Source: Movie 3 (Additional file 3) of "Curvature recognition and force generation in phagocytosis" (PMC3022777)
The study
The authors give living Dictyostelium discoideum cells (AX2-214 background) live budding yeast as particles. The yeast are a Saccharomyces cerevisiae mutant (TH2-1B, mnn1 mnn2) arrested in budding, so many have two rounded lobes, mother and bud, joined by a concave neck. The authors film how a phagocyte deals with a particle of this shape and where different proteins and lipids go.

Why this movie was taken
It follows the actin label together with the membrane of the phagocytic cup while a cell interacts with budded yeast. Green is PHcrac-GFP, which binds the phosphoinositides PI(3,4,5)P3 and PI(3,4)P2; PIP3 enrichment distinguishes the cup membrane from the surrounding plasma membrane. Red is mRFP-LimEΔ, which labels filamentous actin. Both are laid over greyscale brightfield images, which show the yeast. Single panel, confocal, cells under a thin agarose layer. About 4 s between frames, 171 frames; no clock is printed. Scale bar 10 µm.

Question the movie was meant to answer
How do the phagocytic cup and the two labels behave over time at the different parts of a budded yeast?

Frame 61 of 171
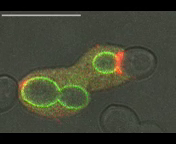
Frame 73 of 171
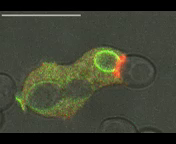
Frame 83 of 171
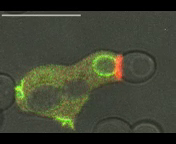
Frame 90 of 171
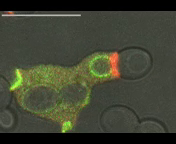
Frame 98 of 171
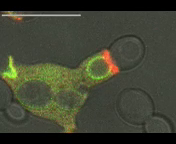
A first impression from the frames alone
A failed, retracted cup keeps its grip for minutes, then restarts and encloses the whole yeast. Frames: both arms retreat to the neck region. A dense LimEΔ band stays there from about frame 57 to 116 (close to 4 min). It then opens into a crescent (116-119), both arms pass the second lobe's equator, and the cup appears closed by frames 158-163. A stalled cup is therefore not committed to release or severing. Inference: the gripping actin and the PIP3-rich membrane retained on the first lobe keep the particle primed for a second attempt. The background does not mention such a reversal.

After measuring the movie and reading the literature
Stalled feeding cup restarts and swallows whole yeast
An amoeba that had pulled its feeding cup back to the waist of a budded yeast held on there for almost four minutes, then pushed forward again and swallowed the whole particle, as the source paper itself reports.

What is untested comes first: why this cup restarted. The movie has one event, one optical plane and no inhibitor, so cause cannot be decided here.

A budded yeast presents an amoeba with a problem: the waist between mother and bud looks like the end of the particle but is not. Here the central cell enclosed one lobe and pushed its cup about halfway over the other. Both arms then drew back over about frames 36-56, and a dense actin band gathered at the waist. The reach of strong actin label from the centre of the first lobe fell from about 37 to 20 pixels and held at 19.9 +/- 0.7 for frames 57-113, or 3.8 minutes. From frame 115 the band opened; within 24-32 seconds it had spread into an advancing cup, which enclosed the yeast by about frame 165. The bare, sharp outline of the exposed lobe during the stall argues for a real retreat.

The observation is right. So is the narrow conclusion that a stalled cup need not end in letting go or cutting: of 7 neck holds I could follow in this and four other movies, 1 restarted, 4 were released and 2 were severed. But it is the paper's own result. The text describes this yeast, the four-minute arrest and the resumption; Figure 2b shows it, Figure 6b appears to show the same cell in separate channels, and Figure 4d,e adds a second case.

The first reader's addition, that gripping actin and retained PIP3 keep the particle primed, is not supported. In Movie 2 an actin band and PHcrac ring persist for roughly 95 frames and the yeast is then severed; Figure 6a also shows a ring and neck actin before severing. The same state led to restart once and severing twice. The ring was near its dimmest just before the restart.

A loose yeast touches the held yeast at frames 112-113, just before the cup moves. I tested this further and it weakened. Another yeast abuts the same lobe at about frames 20-47, while the cup is retreating. In Movie 2 a neighbour lies against or almost against the held lobe at about 134-150 without any restart. Both arms begin within 1-2 pixels of each other, so the movement does not clearly start on the touched side, contrary to my first version. I leave it at 5%. Spontaneous switching remains the default, and the finding as written is already in print.

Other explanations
(1) The rim tilted out of section and never retreated: about 4%. For: single plane, some rotation. Against: paired withdrawal of both arms and a bare, sharp second lobe. Rivals 2-5 concern the trigger only, and none is shown. (2) Actin/PIP3 grip specifically primes restart: about 10%. For: both persist in this one event. Against: both precede severing in 2 other events. (3) A nudge by a neighbouring yeast: about 5%. For: contact at 112-113, rim moves from 115. Against: in this same movie another yeast abuts the same lobe at about frames 20-47 and the cup retreats during that contact; in Movie 2 a neighbour abuts or nearly abuts the held outer lobe at about 134-150 with no restart before severing; the arms start together within 1-2 px; Figure 4d,e shows no evident neighbour. (4) Competition with other structures of the cell: about 15%. For: the other yeast was finished by about 64, PIP3 protrusions were bright at 80-116 and gone by 128. Against: about 50 frames of delay, and the protrusions still measured 52 px at 112 and 116, so their loss follows the restart. (5) Spontaneous switching: about 65%, a default held for lack of a shown trigger.

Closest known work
PMC3022777 (source, opened): same cell, same event, same duration and same conclusion; it does not claim a priming grip on lobe 1. Nothing in the reversal is left as new. PMC7416115 (opened by keyword): Dictyostelium engulfing budded yeast, a Ras/Rac regulator at cup tips; no stall or restart passage returned. PMC2907310 (abstract only): bistable actin cortex, related mechanism, no particle neck. PMC7616836 (abstract only): stalled-wave model of macropinocytic cups, no particle retreat and restart in the abstract. PMC2991294 (abstract only): cup-shape variability in a zipper model, no reversal in the abstract.

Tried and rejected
Rim out of section: unlikely from paired arms and the bare lobe, but not tested in 3D. Repeated frames: none. Band plus PHcrac ring as predictor of restart: came out against, 2 of 3 events severed. Neighbour contact as trigger: two other contact periods without advance. Movement beginning on the touched side, stated in my first version: withdrawn, the arms start together within 1-2 px. Completion of the other phagosome as immediate trigger: about 50 frames too early. Per-arm values for the upper arm at 124-127 are noisy as signal drops below threshold; Movie 2 tracking after about 155 is unreliable and unused. Red intensity as actin amount: not used, saturated.

